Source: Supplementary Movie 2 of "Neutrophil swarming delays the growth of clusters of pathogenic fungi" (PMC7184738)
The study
The authors pattern live fungi in clusters on printed spots (nominally 100 µm across) on glass, add neutrophils isolated from human blood, and film them by time-lapse to study their collective behaviour ("swarming") and the molecules involved.

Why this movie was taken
It tests the role of NADPH oxidase, the enzyme that makes reactive oxygen species. All columns show neutrophils added to a cluster of live Candida albicans. Left: control; middle: Apocynin; right: DPI (both are NADPH oxidase inhibitors, used at 300 µM and 10 µM in the paper, with neutrophils pre-incubated for 30 min). Top row: transmitted light. Bottom row: grey fluorescence of the same fields, not labelled but presumably Hoechst, which stains neutrophil nuclei. Time-lapses used a 10x objective. The printed clock runs from 00:00 to 06:10, apparently hours:minutes, so about 5 min per frame over 75 frames. No scale bar.

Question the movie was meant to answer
How do neutrophils and the fungal cluster behave over time with each inhibitor, compared with the control?

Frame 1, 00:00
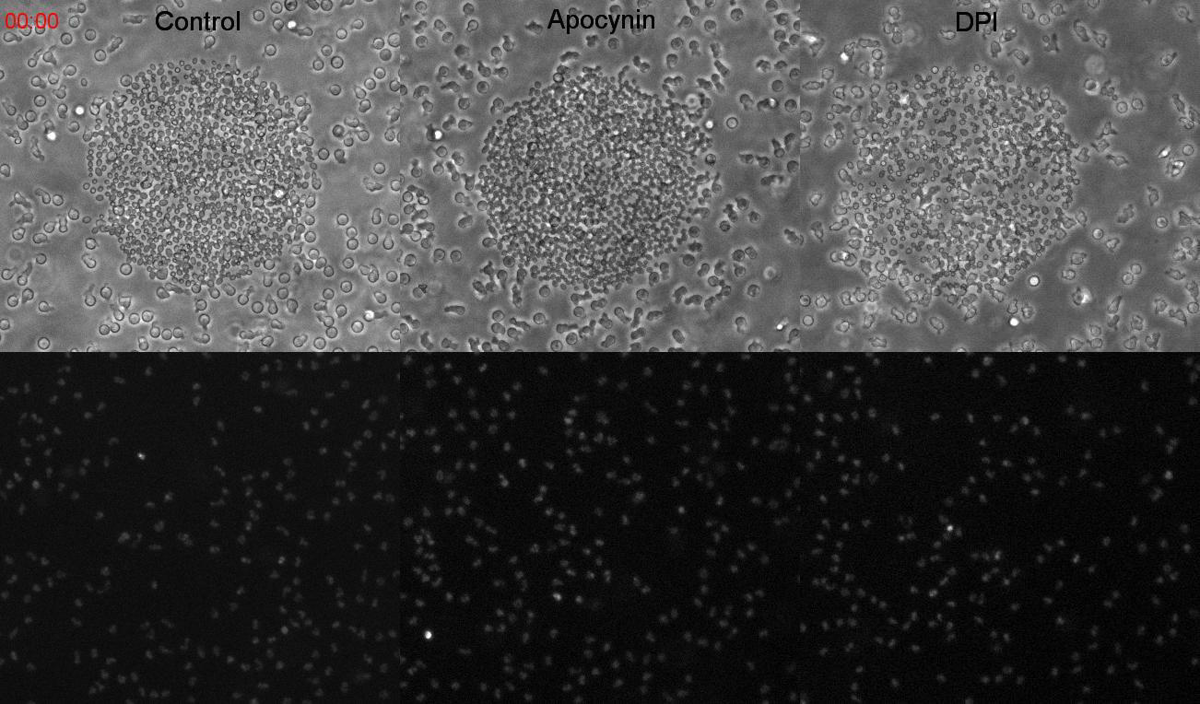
Each field pits human neutrophils against a packed patch of live Candida albicans, a target far too large for one cell to engulf. From other work, neutrophils that touch such a cluster recognise fungal wall sugars such as β-glucan and release leukotriene B4 and chemokines, drawing in more neutrophils until a swarm seals the target. Inside it, NADPH oxidase makes superoxide that helps kill fungus and can drive release of neutrophil extracellular traps. Candida's counter-move is to switch from yeast to hyphae, which can grow out through the swarm. Apocynin hinders oxidase assembly; DPI blocks flavoenzymes, so it also hits mitochondria and other targets. The test is whether recruitment, containment or both depend on the oxidase.

At the start, no swarm has formed. The fungi are small, round yeast cells without visible hyphae, and the DPI patch looks less densely packed, a difference in starting load worth remembering. Neutrophils lie scattered around the patches, and their nuclei, presumably Hoechst-stained, show no concentration over them. Many control neutrophils are still round, whereas many in both inhibitor fields are elongated, as in the apocynin close-up. They are therefore already polarising and probably able to crawl, though one frame cannot show directed migration.

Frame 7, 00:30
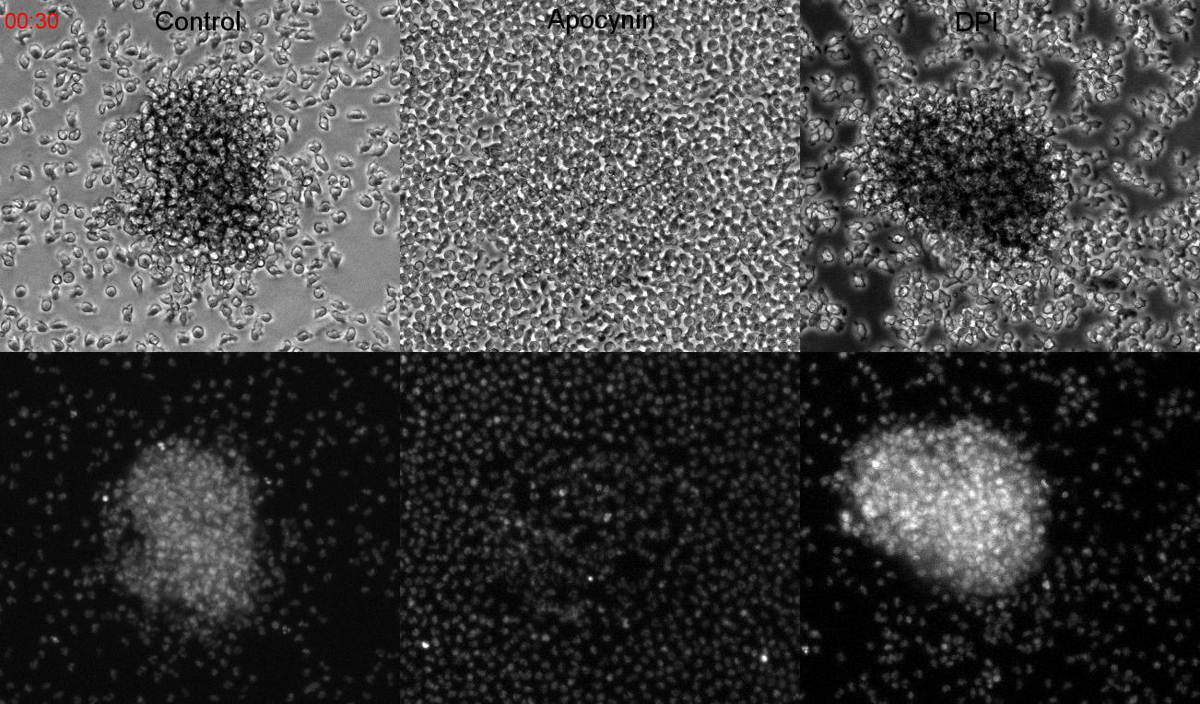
DPI-treated neutrophils have swarmed first and most heavily, control neutrophils follow within 5-10 min, and apocynin-treated ones have not gathered. Under DPI, a first knot of nuclei forms on the fungi by 00:05, more foci appear by 00:10, and these merge into one dense mass by about 00:20. Control cells gather at the patch margin around 00:10, then close inward by 00:20-00:30. Such local foci followed by rapid convergence fit a relay in which early responders release attractants, probably leukotriene B4. By 00:30 the DPI swarm holds about twice the control's nuclear signal, although single nuclei are about equally bright, and in both fields the number of cells outside falls by roughly 40-50%. DPI may even strengthen the relay: it raises leukotriene B4 output in human neutrophils given bacteria (PMC10880102). Both swarms end more compact than the original patch, so neutrophils may be pulling yeast together.

Apocynin-treated neutrophils do not lack access: by 00:20 they have become a dense carpet, probably by settling, yet their nuclei stay nearly evenly spaced, even over the fungi. So far they are not sending or not following the gathering signal. Since DPI spares swarming, oxidase activity may not be needed to start it, and apocynin may act off-target; however, no ROS readout confirms either block.

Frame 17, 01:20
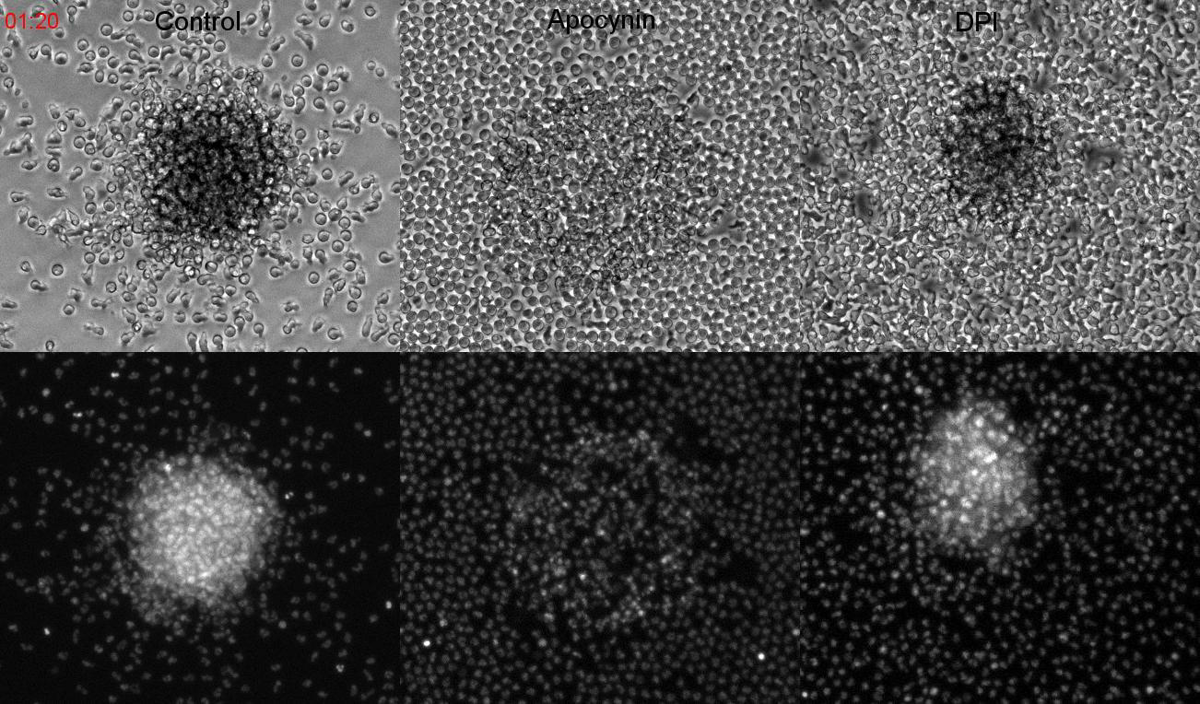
The control and DPI swarms now diverge: control neutrophils hold and tighten theirs, while the DPI swarm contracts and sheds cells. The control mass rounds up, keeps roughly its footprint and its nuclear signal brightens, consistent with continued arrival and packing. The DPI mass loses about two-fifths of its area by 01:05 and about half by 01:20, and shifts about, suggesting weak anchorage to the glass. Compaction alone should concentrate its nuclear signal, yet each unit of area dims and the swarm's total signal falls by more than half. Over the same period the neutrophils around it roughly double, filling the bare gaps. Late settling is an unlikely source, because settling in the apocynin field was essentially over by 00:20. Most of the missing cells have therefore probably crawled out of the swarm.

Apocynin-treated neutrophils still do not swarm, but their nuclei are no longer evenly spaced over the fungi: from about 00:40 they form a patchy, ring-like network inside the patch margin. They probably bind yeast locally without amplifying the signal. Neighbours outside have become rounder and stay evenly spaced, as expected of unpolarised cells receiving no attractant gradient. The fungal patch therefore remains broad and ungathered.

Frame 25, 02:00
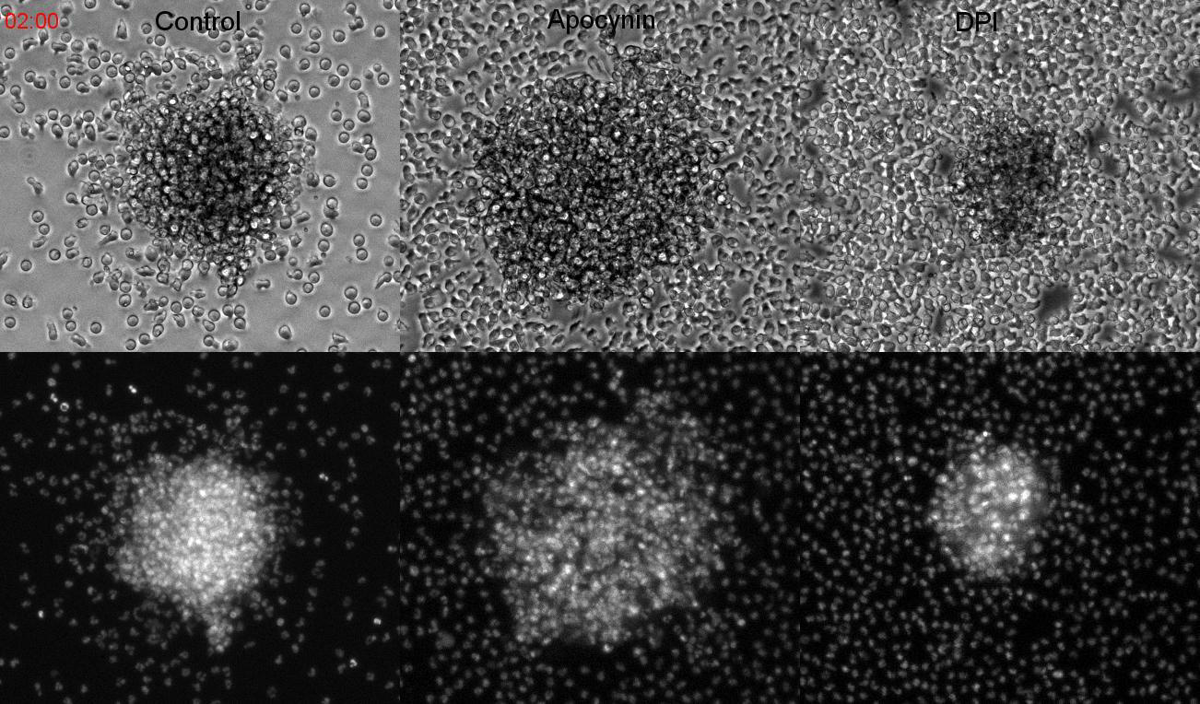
Apocynin-treated neutrophils now swarm, over an hour later than the other two groups, so apocynin has delayed the gathering signal rather than abolished it. From about 01:35 to 01:40 the round neighbours elongate, and nuclei concentrate first at one edge of the patch. By 01:55 they cover nearly all of it, while the surrounding carpet thins and opens gaps, its nuclei falling by about half. Such near-synchronous polarisation and inward movement, after a long lag but at close to the control's pace, suggests a relay crossing its threshold. Rising fungal stimulus or fading inhibition could be the trigger; neither is measured. This swarm still spans the broad patch, without the control's compaction.

The control swarm is still slowly gaining cells: its footprint widens by about a fifth, a small protrusion of nuclei forms at its edge, and the neighbours thin slightly. Many of those neighbours have rounded up, probably because attractant is waning. The DPI swarm shrinks slightly further and looks thinner, while its evenly spread neighbours do not reinforce it.

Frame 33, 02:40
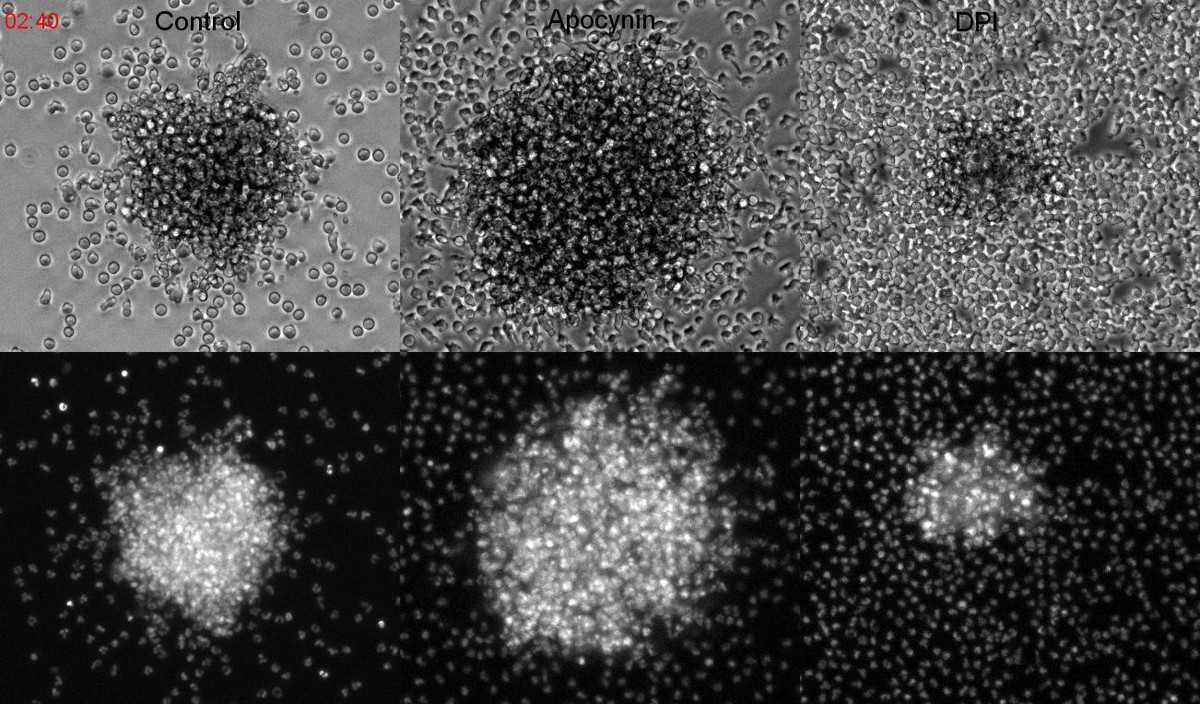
Apocynin-treated neutrophils are still being recruited, and Candida is probably already growing past them. Their swarm both thickens and widens: its nuclear signal brightens, gaps over the fungi close, and its footprint grows by about two-fifths or more. Neighbours remain elongated and their number falls by almost half, as expected if an attractant is still drawing down the local pool. An hour after onset the swarm has filled at least as fast as the control's did, so the relay, once triggered, seems unimpaired. It may run longer here because more fungus remains exposed. From about 02:25, a few straight, dark filaments project from its margin; they hold their places, and no matching nuclei lie along them. They are probably early hyphae rather than neutrophil tails.

The control swarm also keeps gaining cells, modestly: its protrusion merges into a slightly broader, irregular mass while its mostly round neighbours thin by about a fifth. One thin, nucleus-free thread at its edge by 02:35-02:40 may be a hypha.

The DPI swarm loosens: its nuclei become separately resolvable and its outline ragged. Gaps in the surrounding carpet open and close, so those cells still move, but their number stays level and they do not converge. Lost signalling or little remaining fungus could explain this.

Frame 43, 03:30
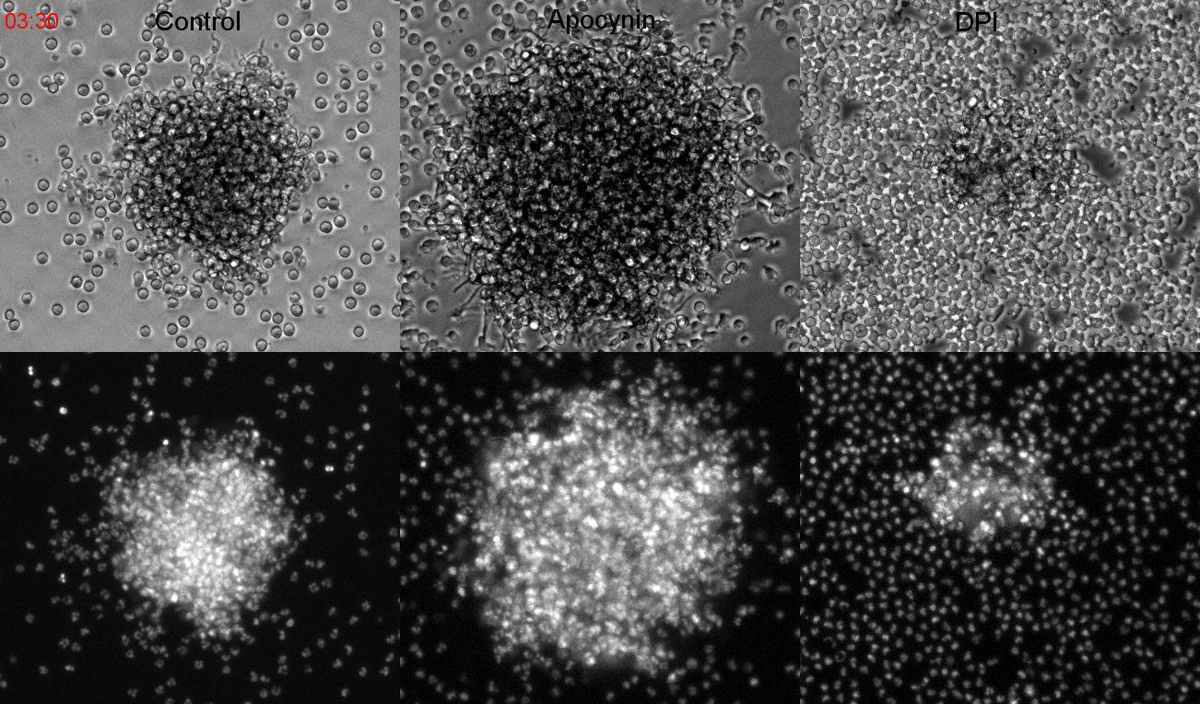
Candida is breaking out of the apocynin-treated swarm: by 03:30 thin, straight filaments project from several parts of its margin, longer and more numerous than at 02:40, reaching past the packed neutrophils. They are narrower than a crawling neutrophil and have no obvious matching nuclei, so they are almost certainly hyphae, although a few stretched neutrophils could look similar. The long delay probably gave the yeast time to germinate: in the paper's other movie, Candida without neutrophils sends out hyphae by about 01:40, before the fungi here were fully covered. Weakened killing may add to the escape. The swarm broadens by about 15% and frays at its edge, while many of its dwindling neighbours round up, suggesting that recruitment is waning just as containment is tested.

The control swarm broadens slightly and stays angular. Two thin, curved, nucleus-free threads stand out from one edge from about 03:10, probably hyphae, so even this swarm leaks a little.

Under DPI, the remaining swarm cells rearrange rather than rebuild. Nuclei briefly line up across the cluster and then spread, leaving a hazy, nucleus-poor patch. That haze could be out-of-focus nuclei, stained fungi or released DNA; nothing here identifies NETs. The surrounding carpet still does not converge.

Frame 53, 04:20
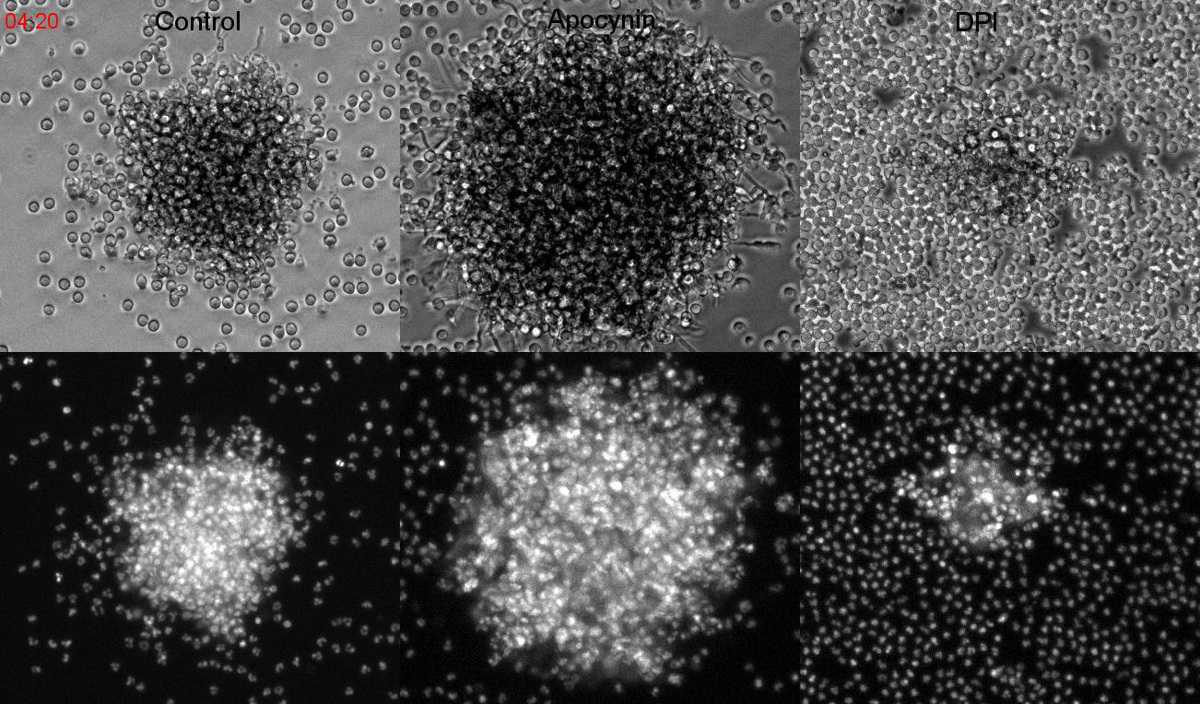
Candida is now clearly escaping the apocynin-treated swarm: the filaments have lengthened and multiplied, and several reach a few neutrophil diameters beyond the packed cells. Their straight, persistent outgrowth and lack of matching strings of nuclei strengthen the hyphal reading over stretched neutrophils. Dense nuclear cover therefore does not equal containment. Some neutrophils lie beside the filaments, but most neighbours stay round; their number still dwindles, so a trickle may continue, but no new wave of recruitment follows. The hyphae may be outrunning a fading relay and a depleted local pool, with impaired oxidative killing a possible but unmeasured contributor.

The control swarm keeps its footprint, with slightly looser nuclei along one edge. One of the two thin threads there has lengthened, as a hypha would, but escape remains far smaller than under apocynin.

The DPI swarm neither rebuilds nor disperses. Its nuclei keep changing places over the persistent haze, so cells remain motile, while round neighbours open and close gaps without converging. No hyphae are evident, which may reflect its sparser starting fungus or simply the dense carpet hiding them.

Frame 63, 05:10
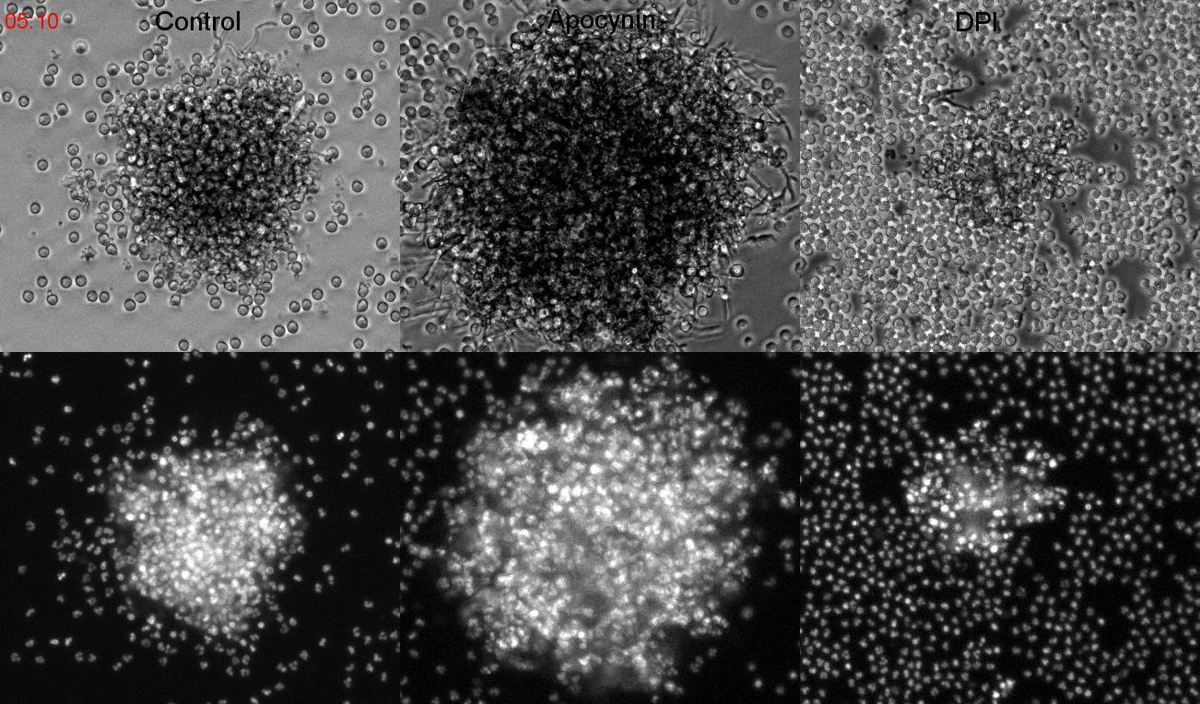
Candida keeps extending through containment under apocynin, and thin outgrowth from the control swarm is now clearer. Around the apocynin-treated swarm the filaments are longer and more numerous, some curving along its margin. Neutrophils border some of them, but the swarm's footprint barely grows, so no visible second wave matches the fungal growth. In the control, the projections at one edge have lengthened into fine, curved threads without matching nuclei. They are probably hyphae, so this swarm restricts Candida much better but not completely. Its mostly round neighbours show little new recruitment.

Candida has probably survived under DPI too. From about 04:30 a dark, straight filament lies in a gap beside the swarm, and by 05:10 it shows as two rods meeting at one end. It keeps its place for over half an hour while neutrophils move around it, and no nuclei follow its line, as expected of a branched hypha or two touching ones rather than of a stretched neutrophil. A fainter line crosses the carpet farther away and is more ambiguous. The swarm's rim of bright nuclei looks slightly fuller, but single nuclei throughout the carpet have brightened about as much and the carpet has hardly thinned, so rearrangement fits better than recruitment. Cell-poor gaps persist beside it from about 04:45.

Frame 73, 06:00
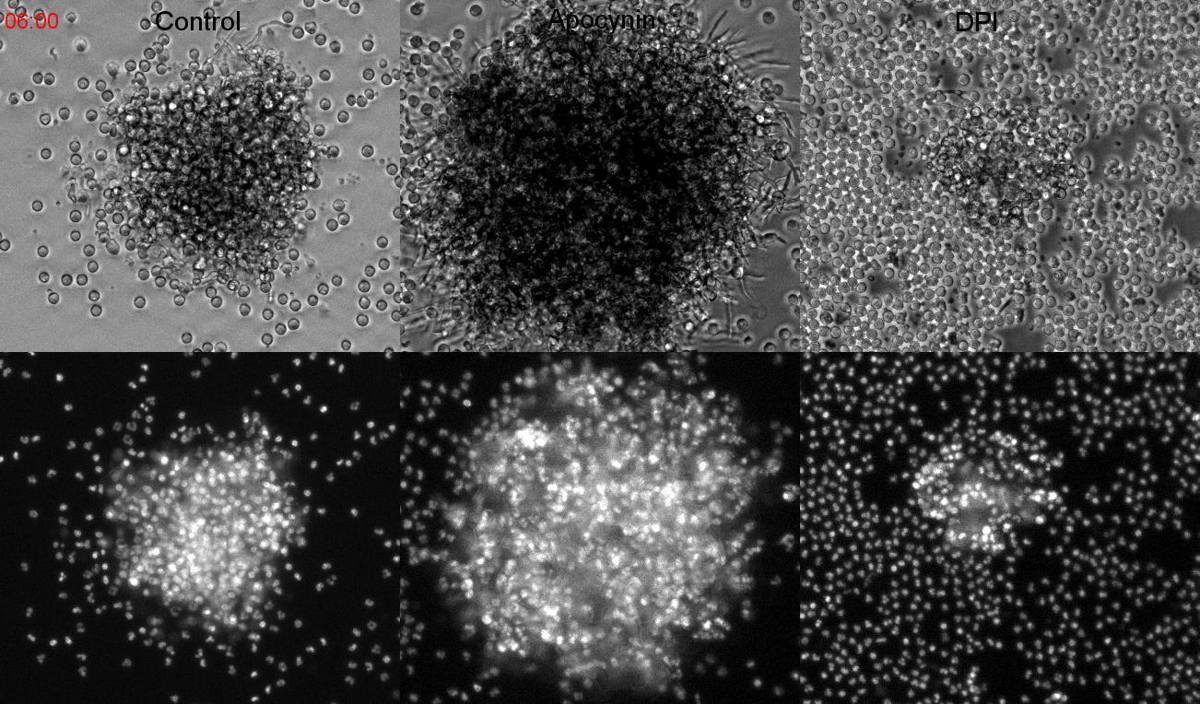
Apocynin-treated neutrophils are still losing containment as Candida's hyphae lengthen into a radiating fringe, clearest along one upper flank, while the packed mass barely widens. Their nuclear signal becomes gradually hazier across the swarm. Fungal growth may be lifting cells out of focus, or DNA may be leaking from dying cells or NETs. In the paper's other movie, diffuse Hoechst signal in an untreated swarm accompanies extracellular DNA, but this stain alone cannot separate the two.

The control swarm holds its footprint with slightly looser nuclei, yet its containment leaks a little more: thin threads now cross at the first edge, and new ones appear at the opposite margin from about 05:35. Most outgrowth is still restrained, without new recruitment.

DPI-treated neutrophils rearrange into a rounder cluster with a bright rim around its hazy, nucleus-poor core, and cell-poor zones persist beside it without a wider wave of arrivals. One rod of the filament beside them stays visible in the same place to about 05:55-06:00 as carpet cells close over parts of it. More than an hour without moving strengthens the hyphal reading. A short, dark rod persists in the carpet, perhaps also fungal.

